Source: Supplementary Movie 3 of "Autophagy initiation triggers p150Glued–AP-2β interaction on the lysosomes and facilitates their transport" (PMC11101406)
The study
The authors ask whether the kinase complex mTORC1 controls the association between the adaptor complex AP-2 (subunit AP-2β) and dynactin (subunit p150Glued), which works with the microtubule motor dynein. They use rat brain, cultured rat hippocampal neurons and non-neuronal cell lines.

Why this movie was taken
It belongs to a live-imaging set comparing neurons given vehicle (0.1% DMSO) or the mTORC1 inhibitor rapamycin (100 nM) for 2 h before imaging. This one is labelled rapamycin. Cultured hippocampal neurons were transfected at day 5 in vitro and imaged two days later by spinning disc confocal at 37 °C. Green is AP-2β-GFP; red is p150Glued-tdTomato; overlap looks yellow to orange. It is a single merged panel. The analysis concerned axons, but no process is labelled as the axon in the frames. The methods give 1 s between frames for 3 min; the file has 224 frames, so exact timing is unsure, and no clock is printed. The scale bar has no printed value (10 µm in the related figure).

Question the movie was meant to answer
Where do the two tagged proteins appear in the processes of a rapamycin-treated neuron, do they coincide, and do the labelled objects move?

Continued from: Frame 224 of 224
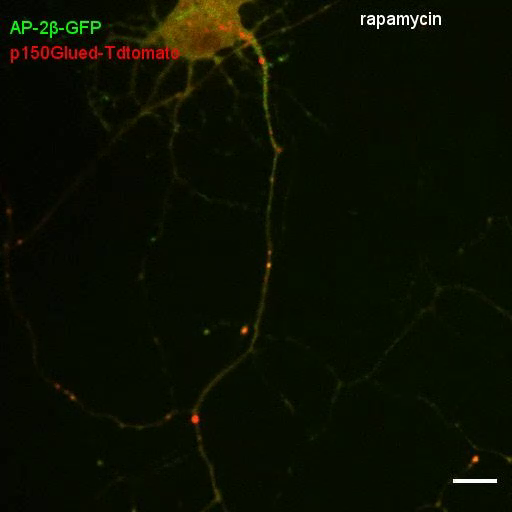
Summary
Dynactin, which contains p150Glued, helps dynein carry cargo toward microtubule minus ends, while AP-2 gathers cargo for endocytosis. In this rapamycin-treated neuron, discrete p150Glued puncta moved mostly toward the soma or branch point, in short runs broken by long stalls. Assuming 1 s per frame and a 10 µm bar, runs reached about 0.5–1 µm/s, compatible with dynein. The carrier nearest the branch covered about 34 µm in all, with an AP-2β peak moving along with it. Neighbouring puncta met and parted, so motors probably engage carrier by carrier. Two carriers reached a faint fixed AP-2β-rich site by about 92 s; AP-2β there rose severalfold, one p150Glued punctum left by 125–127 s, and more AP-2β stayed than before. The nearest-branch carrier arrived there by 220 s. Traffic between branch point and bend largely stalled around 177–201 s, while carriers in the side branch and distal main process kept coming inward. The branch-point spot only crept about 1 µm.

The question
Largely yes. Both proteins occupy the soma and processes, with p150Glued in conspicuous puncta and AP-2β mainly diffuse. They coincide brightly in spots that hardly move, at the branch point and beside the shaft, and more weakly on some mobile carriers. The carrier nearest the branch had AP-2β about half above the shaft's pool through most runs (clearest at frames 86–156), and the same sites showed no such peak when it was absent. The lower runner also bore some (frames 58–71); the upper leader and the fast side-branch runner showed little or none. Such joint, soma-directed movement fits reports that AP-2 travels retrogradely in axons at 0.4–0.5 µm/s and that AP-2β binds p150Glued (PMC5385568). A merged, compressed image limits how weak a load can be judged. The vehicle-treated companion neuron also shows moving double-labelled puncta, so one cell of each cannot show rapamycin's effect.

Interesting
First, one AP-2β-rich site repeatedly hosts p150Glued stalls and gains AP-2β when carriers arrive (frames 86–128 and 220–224). It could be an endocytic site or a parked organelle where carriers exchange or leave AP-2β. I am confident of the arrivals and the gain, less so of delivery over local recruitment. Photoactivating AP-2β on a carrier before it arrives, with clathrin and organelle markers, would test this.

Second, p150Glued carriers associate and separate reversibly (frames 30–71, 104–121, 204–224). This probably reflects apposed organelles with independently engaged motors; fission remains possible, so confidence is moderate. Super-resolution imaging with membrane labels, or photoconverting single puncta, would distinguish these.

Third, the AP-2β load varies between carriers and over time: it fell to roughly half on the nearest-branch carrier when it parked after about frame 160, and by more than half in the branch-point spot, while the spot beside the shaft lost about a fifth. That argues against uniform bleaching alone and suggests exchange with the cytosol, though focus could contribute. FRAP of AP-2β on parked and running carriers would test it.

Fourth, one p150Glued punctum in a separate process moves outward overall by several micrometres, mostly after frame 201, despite reversals. Dynactin may ride on kinesin-driven cargo, or dynein may pull outward along oppositely oriented microtubules. EB3 comets would show polarity, and acute kinesin-1 or dynein inhibition would test the motor.

